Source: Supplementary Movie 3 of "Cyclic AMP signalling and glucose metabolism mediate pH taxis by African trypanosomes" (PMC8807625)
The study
The authors grow procyclic (insect midgut) forms of Trypanosoma brucei on semi-solid agarose plates, where early procyclic forms migrate in groups ("social motility") as projections from the inoculation site. They test how communities respond to chemicals spotted nearby.

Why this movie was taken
It shows early procyclic forms (wild type, probably strain EATRO1125 on DTM medium, as in the matching figure) exposed to sodium hydroxide. About 200,000 cells were spotted and grown until projections were about 2 cm long; NaOH (normally 30 µl of 1 M) was then pipetted about 1.3-1.5 cm from the projections. One whole petri dish (85 mm) is filmed, with NaOH on both sides; black arrows labelled OH- and red dots mark the sites. There is no fluorescent marker; the short red lines and the plate colours are not explained. Plates were incubated 16-20 h in such assays; frame interval and scale bar are not given. The supplement says the video is a rewind loop, so part may play backwards.

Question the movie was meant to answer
Does NaOH affect the projections, and if so, which ones and how?

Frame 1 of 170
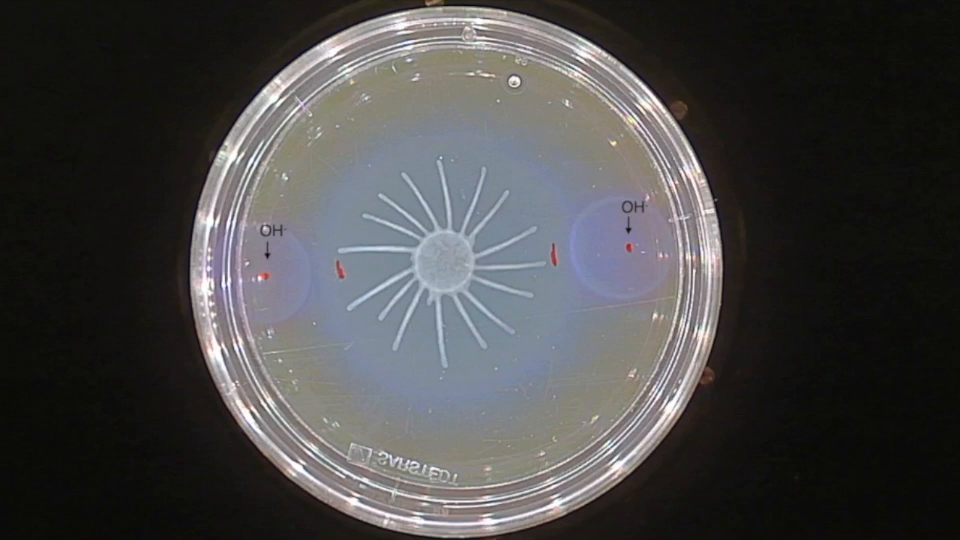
A community of early procyclic *Trypanosoma brucei*, the form that lives in the tsetse midgut, is spreading over semi-solid agarose. Each cell swims with a beating flagellum attached along its body. On a surface the cells move as groups, and division adds cells as the columns advance. The dense disc is the inoculated population, and sixteen slender projections radiate from it, with one short stub that has barely left the edge.

The projections are nearly straight, evenly spaced and do not touch, which fits columns that move outward and avoid their neighbours. Procyclic forms are known to excrete acids, mainly acetate and succinate (PMC3868518), so the community probably builds its own pH gradient. The frame does not show that gradient: the broad tinted halo sits at the centre of the dish and has a similar size on a companion plate with a much smaller colony, so it is probably lighting rather than medium changed by the cells.

NaOH tests whether migrating groups sense an outside alkaline source. It could attract, repel, stall or kill them. Distinct round zones surround both application sites, so alkali has probably already begun to spread into the agarose. The projections facing the two sites still point radially, like those facing away, with no clear bending. This is the baseline: any response to alkali should appear first in the nearest tips, with the far projections as an internal control.

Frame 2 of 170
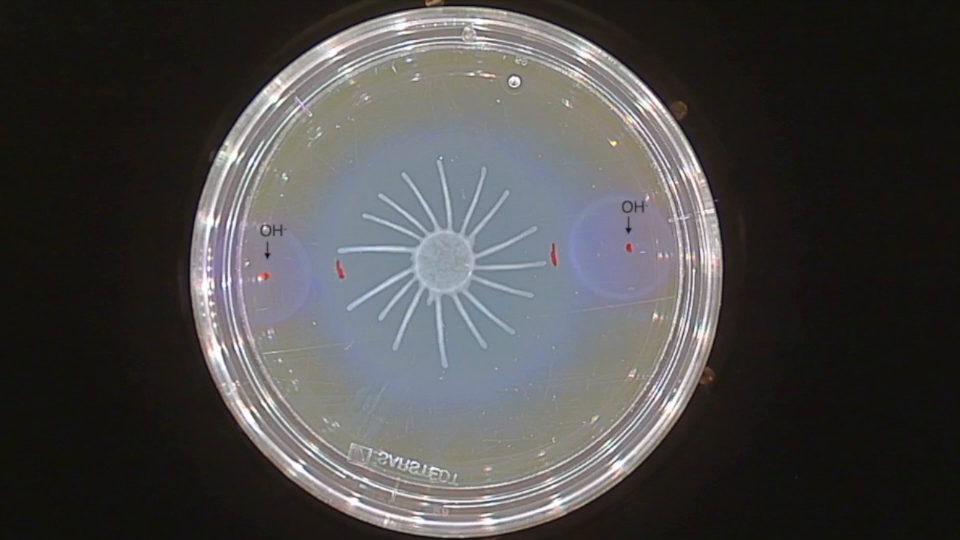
The trypanosome community did not visibly change over this interval. Every projection keeps its length and radial course, including those whose tips lie nearest the two NaOH sites, and the zones around those sites have not measurably widened.

The nearest columns therefore show no abrupt retreat or collapse in this single step. That says little yet about whether the cells sense alkali, because the frame interval is unknown and may be short relative to group migration. Hydroxide also has to diffuse through the agarose, where the medium's buffer and probably the acids excreted by the parasites would neutralise part of it, so the tips may not yet have met a meaningful pH change.

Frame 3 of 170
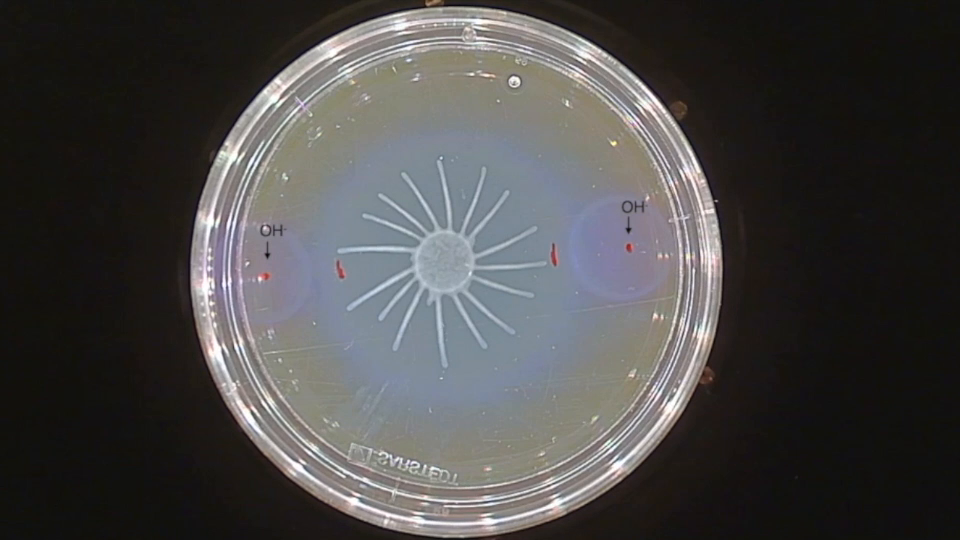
The trypanosome community again essentially holds its form. The columns nearest the two NaOH sites keep the same heading as those facing away, and nearly the same length; the tip pointing most directly at one site may have crept outward by about 0.1 mm, at the limit of what can be measured. The tint of the alkali zones weakens slightly, but the tint of the whole plate falls too, so this alone does not show dispersal.

The nearest tips still lie about 4 mm short of the visible edges of the alkali zones, so their cells may not yet have met a strong pH change. Those edges need not mark where hydroxide stops, because a weaker gradient could extend further unseen. Two nearly unchanged steps make an immediate, large-scale collapse or retreat unlikely over the time sampled. They cannot exclude slower repulsion or attraction, since a column turns or stalls only as many cells shift their net movement, and individual swimming is not resolved here. Because part of the movie may run backwards, these nearly still frames also do not show which way time is running.

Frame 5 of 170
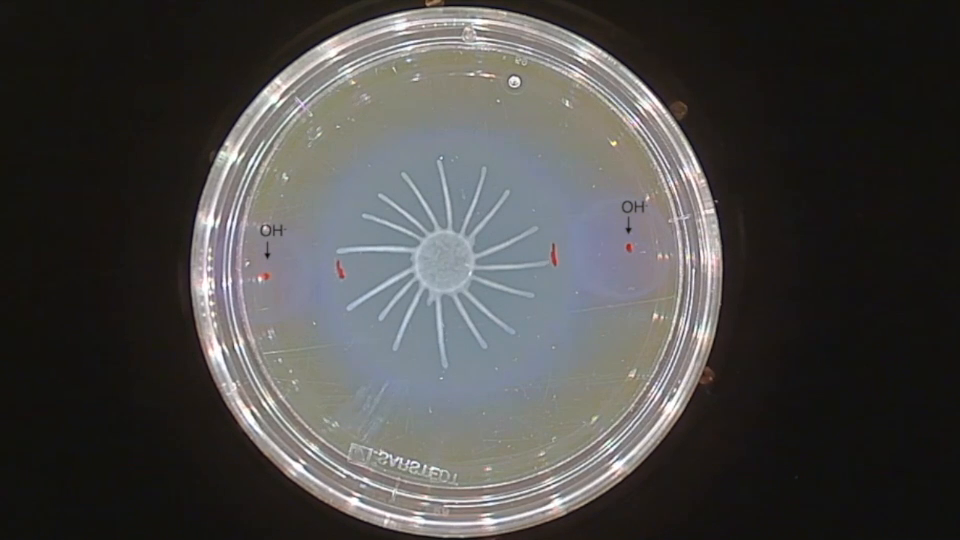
The alkali is now spreading into the agarose and being diluted. The zones around both NaOH sites lose their sharp rims and fade, and the one beside the longer mark now blends into the halo around the community. Diffusion, plus neutralisation by the medium's buffer and probably by acids the parasites excrete, would produce this. Because diffusion smooths gradients rather than sharpening them, this stretch most likely runs forward in time.

The trypanosome columns keep their radial layout, and none retreats or bends clearly. The column pointing most directly at that site has crept outward by roughly 0.4-0.5 mm, judged from the dish width, its faint new tip now almost at the mark, while other columns move by no more than about 0.2 mm. The shift is small and could be the start of attraction or an uneven ordinary advance, but it argues against prompt repulsion.

The fading is progressive: the zones are already weaker in the frame between, and the tip is partway along. Cells at the most exposed tip are therefore probably advancing while the visible alkali is still dispersing.

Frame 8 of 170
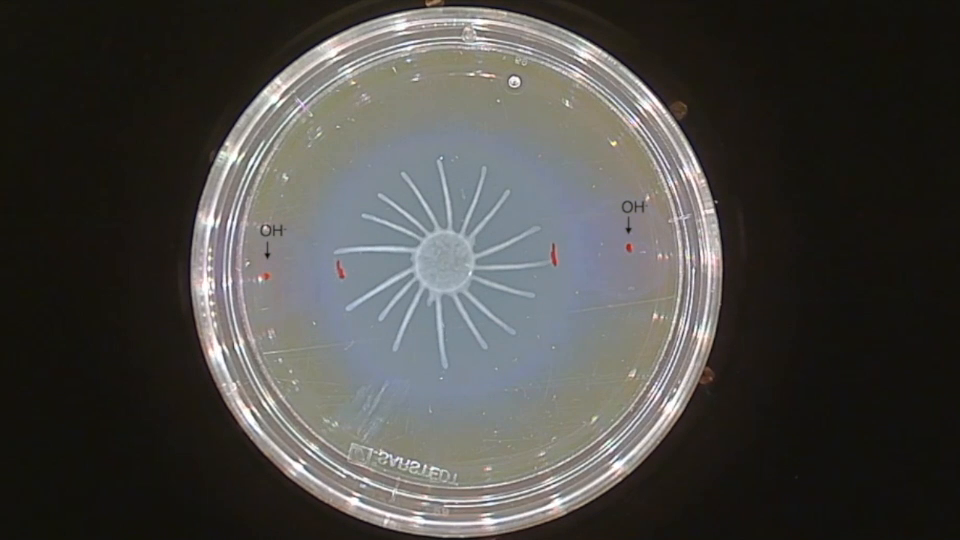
The alkali keeps spreading and being neutralised. Both application zones grow fainter and their outlines dissolve into the halo around the community, so a shallower gradient is probably reaching the tips. This again fits diffusion and supports time running forward.

The trypanosome columns facing NaOH appear to be advancing. The long column beside the shorter mark and one near the opposite site have each moved outward by roughly 0.3 mm, judged from the dish width. The columns pointing away from both sites gain 0.1 mm or less. This bias favours attraction, or at least faster advance on the alkaline side, over repulsion or killing, but the shifts are small and no column clearly turns yet. In the column already at the longer mark, the mark hides any further gain.

One possibility is that cells at the leading tips sense the rise in pH and bias their net swimming toward it. Differences in growth or surface wetness could also contribute.

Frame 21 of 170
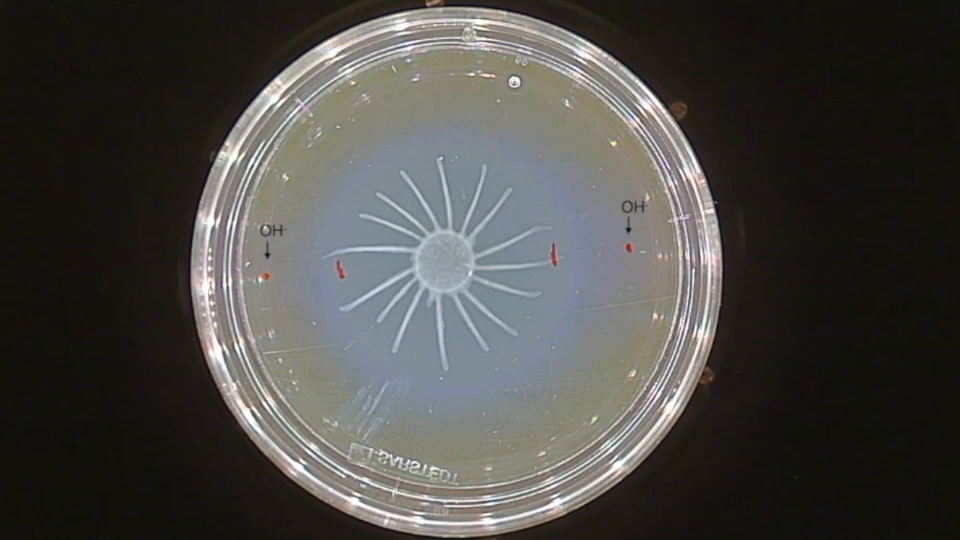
The trypanosome columns facing the NaOH are now turning toward it as well as lengthening, which is the clearest evidence so far for attraction. The column beside the shorter mark has extended by about 2 mm, judged from the dish width, and its tip curves toward the nearby site. On the other side, the column above the longer mark gains a similar length and its end bends over toward the alkali, while the column that had been hidden at that mark now emerges beyond it as a faint thread. The next columns out on both sides advance about 1 mm, their tips hooking slightly the same way. Columns facing away lengthen only by about 0.3 mm and keep their courses.

Only the newest segments curve while the older parts stay in place, so cells at the leading tips are probably steering and followers extend the track. Faster growth alone would not explain the turning. The new ends look thin and faint, perhaps because migration outpaces the supply of cells. With the application zones still fading, the tips are probably following a shallow gradient, although rising pH and neutralisation of excreted acid cannot be separated here.

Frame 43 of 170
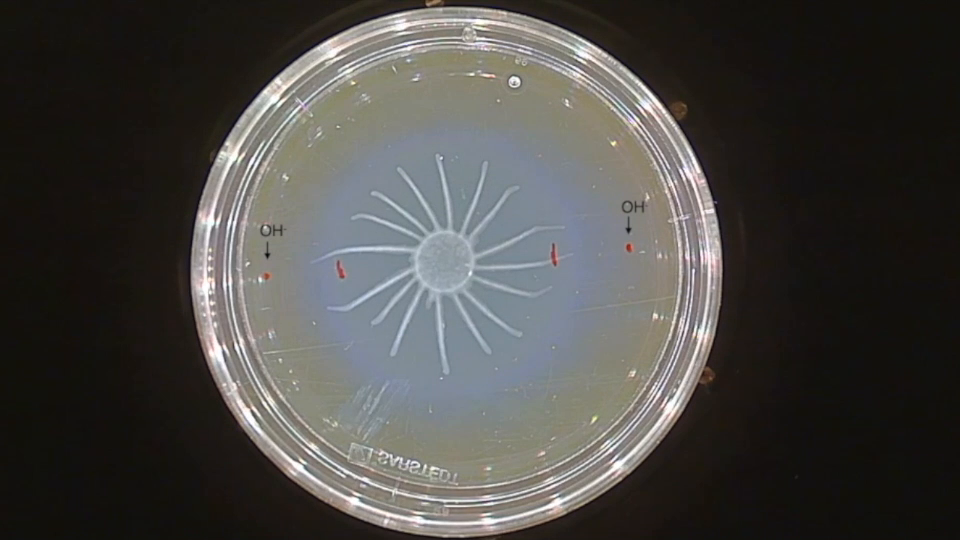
The trypanosome columns continue to be drawn toward the NaOH, and the response now reaches columns farther round the community. On both sides, the leading columns gain another 2 mm or so, judged from the dish width, but more slowly per frame than before, and their pace keeps falling through this stretch. The thread beyond the longer mark lengthens by about 1.5 mm and curves toward the alkali. The neighbours on either side now advance almost as far as the leaders and hook clearly toward their nearer source, including columns that started at steep angles to it. Columns roughly perpendicular to the two sites gain only about half a millimetre and stay nearly straight.

This graded, two-sided bending fits tips steering up a diffusing pH gradient that reaches the more distant columns later or more weakly. The bent tips draw closer together without merging. Attraction may be partly overcoming the columns' usual mutual avoidance, with the avoidance perhaps keeping some tips from aiming straight at the source. No tip stalls, so the alkali reaching them is evidently not yet inhibitory.

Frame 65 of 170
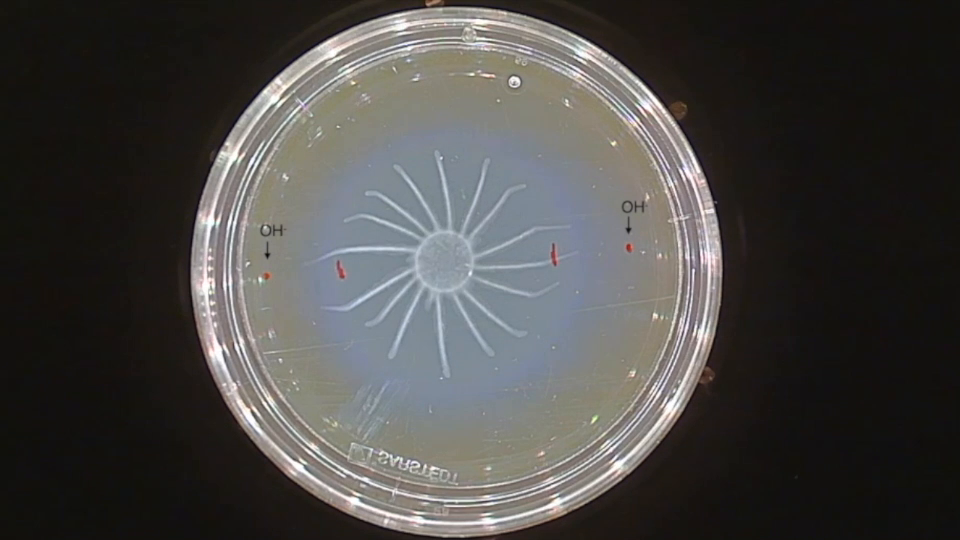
The trypanosome columns are still steering toward the alkali, but the nearest ones are now advancing more slowly while turning spreads to those farther round. The leading tips on both sides gain only about 0.8-1 mm, judged from the dish width, against roughly 2 mm over the previous similar stretch. The flanking columns gain about 0.8-1.3 mm, as much or more, and their new ends hook more sharply toward the nearer NaOH site, including some that began well off its axis. Columns perpendicular to both sites add about half a millimetre and remain almost straight.

This convergence in pace fits a gradient that is broadening and flattening as hydroxide diffuses and is neutralised, giving distant tips more guidance and near tips less. The slowing could also reflect too few cells feeding the thin leading ends, or mild alkaline stress, but no tip stops or turns away. The original stub has barely grown, perhaps because its close neighbours crowd it.

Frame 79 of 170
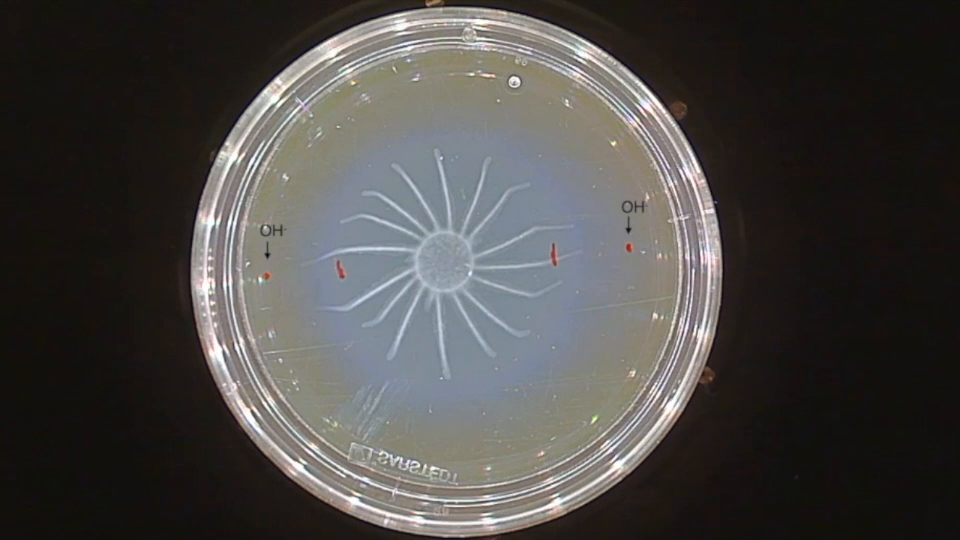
The trypanosome columns keep creeping toward the alkali, and the leading and flanking columns now advance at nearly the same pace. Tips on both NaOH-facing sides gain roughly 0.5-0.8 mm, judged from the dish width. Over this shorter stretch that is close to the flanking columns' previous rate and perhaps slightly below the leaders'. Columns perpendicular to the sites gain only about 0.3 mm and still run almost straight.

The new ends mostly continue along headings already taken rather than turning further, so the tips are probably holding course in a shallow gradient. The application zones can no longer be told from the surrounding agarose, consistent with dispersed and partly neutralised alkali, though a residual gradient could persist unseen.

Neighbouring bent tips still do not fuse, so mutual avoidance probably continues alongside attraction. The faint leading tips show no retreat or arrest, which makes strong alkaline damage unlikely, but limited cell supply could still hold back their pace.

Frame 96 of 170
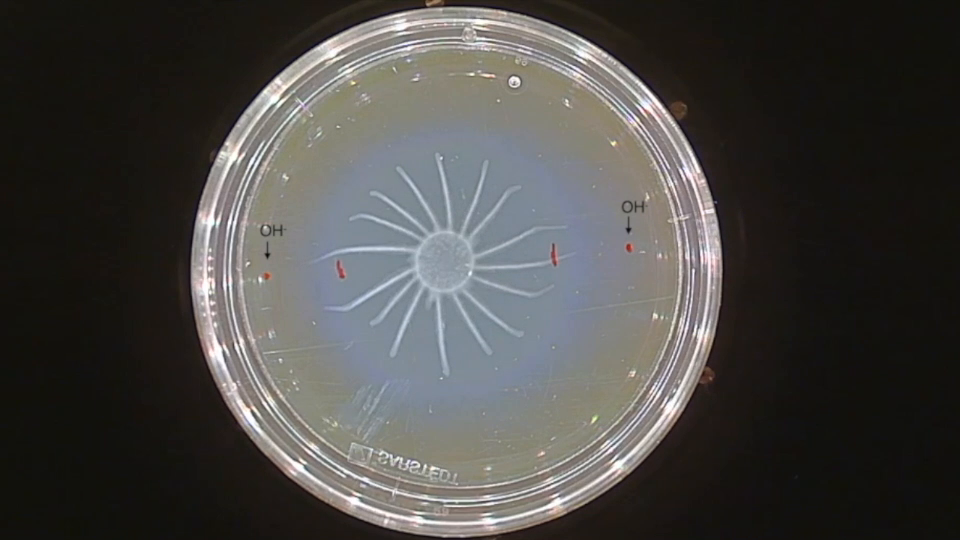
The trypanosome columns are almost certainly not retreating here; the movie has reached its turning point and is playing backwards. The columns first keep advancing until about frame 89, by another 0.2-0.4 mm where they face or flank the NaOH, judged from the dish width. From frame 90 every column then shortens together. By the last frame the NaOH-facing and flanking tips have lost roughly 1.3-1.9 mm from that maximum, and the columns perpendicular to the sites about half that.

The hooked ends withdraw along their own tracks, leaving no stranded cells, and the graded pattern of the earlier advance is reproduced in reverse. Real repulsion or alkaline death should instead strike the most exposed tips first and leave cells or a faded trail behind. A loss this orderly, shared by distant columns, fits the stated rewind loop.

The farthest advance near frame 89 is therefore the last biological outcome shown: tips on both sides steered toward alkali and were still creeping forward, with none clearly arrested or repelled. A few frames undo what took many to build, so the rewind runs faster than the forward pass and its pace says nothing about swimming.

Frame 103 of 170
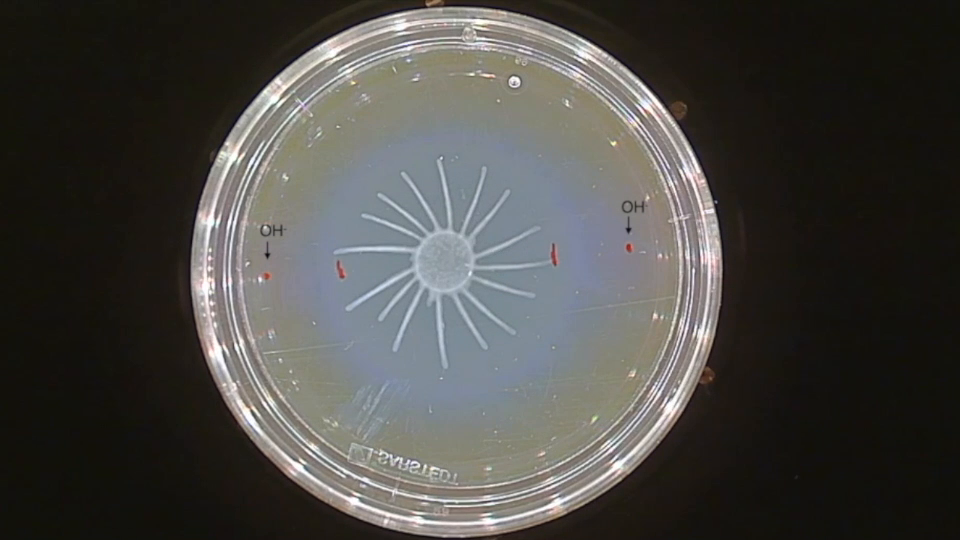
The trypanosome columns are still being shown in rewind, so their shortening uncovers the earlier history of the alkaline response rather than a new one. Over this short stretch the NaOH-facing columns lose roughly 3-4 mm, judged from the dish width, while those perpendicular to the sites lose only about 1 mm. Read forward, the exposed columns gained about three times as much length, which supports directional attraction rather than general faster spreading.

The hooks disappear together with the distal ends, leaving nearly straight, radial columns and no abandoned tracks. The bends therefore lay in newly laid segments: leading cells probably steered while the established parts stayed put. Among the columns facing NaOH, the thin, faint ends also vanish first, consistent with sparse cells at the advancing tips.

These few frames undo most of the forward advance, confirming that the rewind is much faster and cannot be used to judge migration speed.

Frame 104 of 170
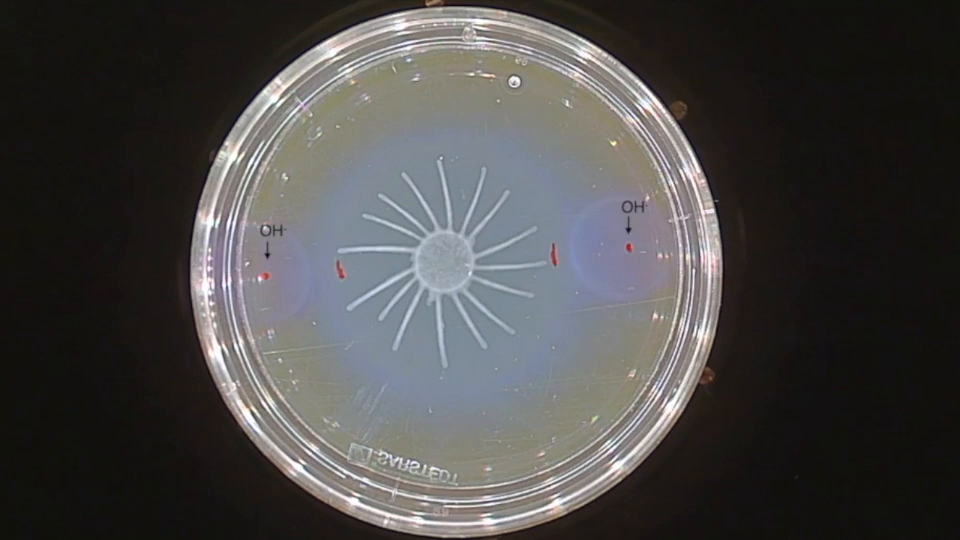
The trypanosome community is back at essentially its starting state, because the rewind has reached or nearly reached the beginning, or the loop has restarted. The round alkali zones reappear with sharp rims at both sites. Diffusion cannot re-concentrate hydroxide, and a second NaOH dose would not shorten columns back to their original lengths.

Read forward, this step is the earliest part of the response. The most directly exposed columns on both sides differ by only about 0.5-1 mm, judged from the dish width, while their neighbours and those perpendicular to the sites differ by only about 0.1-0.2 mm. The bias toward alkali was therefore present while the visible zones were dispersing, with the nearest tip still about 4 mm short of the zone's rim. Leading cells were probably responding to a weaker pH rise beyond that rim, although a diffusing by-product of neutralisation cannot be excluded. The columns are nearly straight here, so faster outward advance was visible before clear turning.

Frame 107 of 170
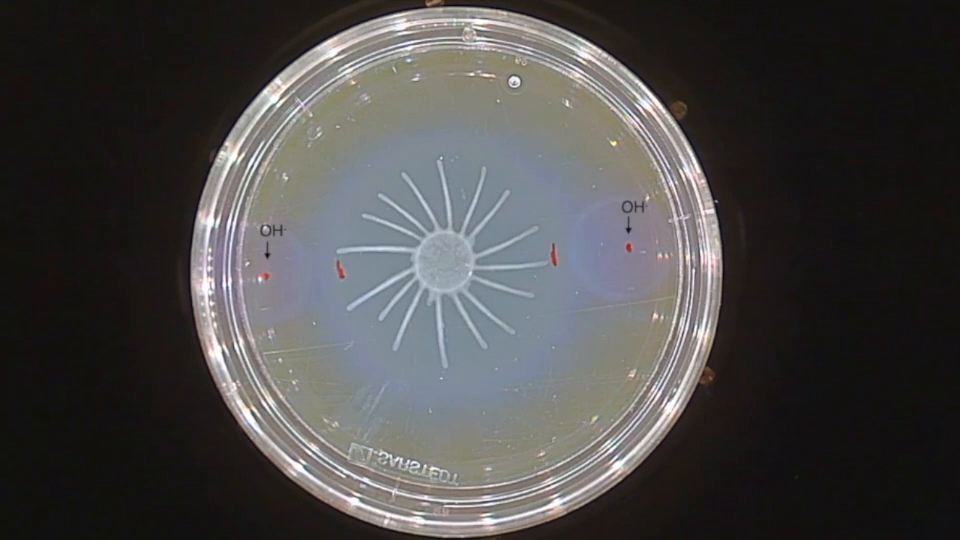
The movie has almost certainly restarted its forward run. The zones around both NaOH sites are most distinct at frame 105, where the rewind ends, and then lose contrast together over the next two frames. Fading and blurring rims fit hydroxide diffusing through the agarose and being neutralised, so this settles the direction that the previous note left open.

The trypanosome columns have barely moved, and none bends. Only the most exposed tips have begun to creep outward: the one approaching the longer mark by about 0.3-0.4 mm, judged from the dish width, and its neighbour above by about 0.2 mm. Columns perpendicular to the two sites gain less than 0.1 mm. The first displacement therefore appears while the visible zones are only starting to disperse, in the columns nearest the alkali. Leading cells there may respond to a gradient weaker than the tint can show, but with real times unknown the steps cannot measure a sensing delay.

The same order of gradual fading and first creep occurred at frames 1-5. This second pass is a replay of one plate, so any attraction seen again will not be independent confirmation.

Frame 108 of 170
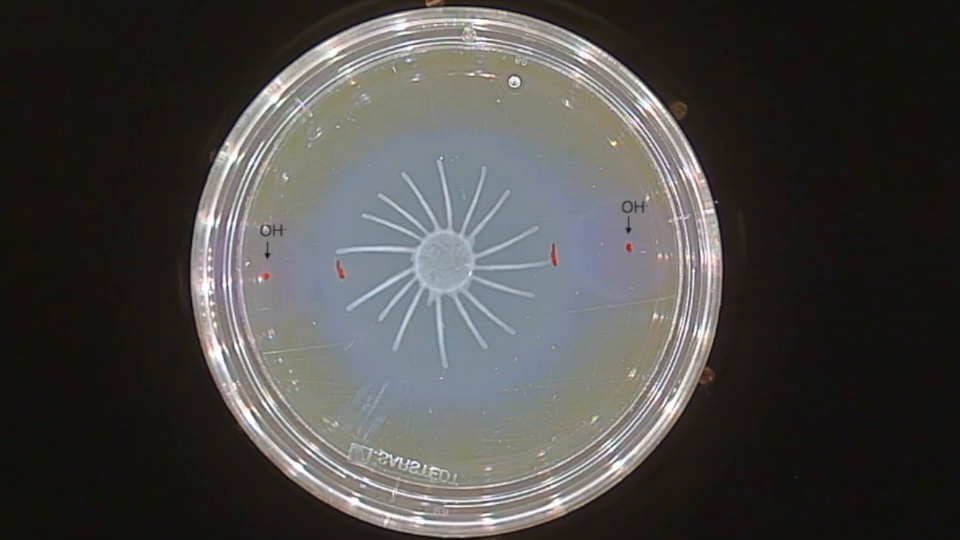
The alkali keeps dispersing into the agarose, and the most exposed trypanosome column is already creeping toward it. The application zone beside the longer mark loses more of its rim and merges further with the halo around the community, and the opposite zone is now hard to separate from its surroundings. The near rim fades roughly in place instead of sweeping toward the columns. The visible tint is therefore probably being diluted or neutralised below detection, and its edge is not a reliable guide to how far a weaker pH gradient has spread.

The column pointing at the longer mark extends its thin, faint end by roughly 0.3 mm, judged from the dish width, and now touches the mark. The other columns facing NaOH, like those facing away, change by 0.1 mm or less and keep their headings. Migrating groups probably need longer than one step to shift their front by a visible distance, so the stillness of the other tips does not show that their leading cells have failed to sense the change.

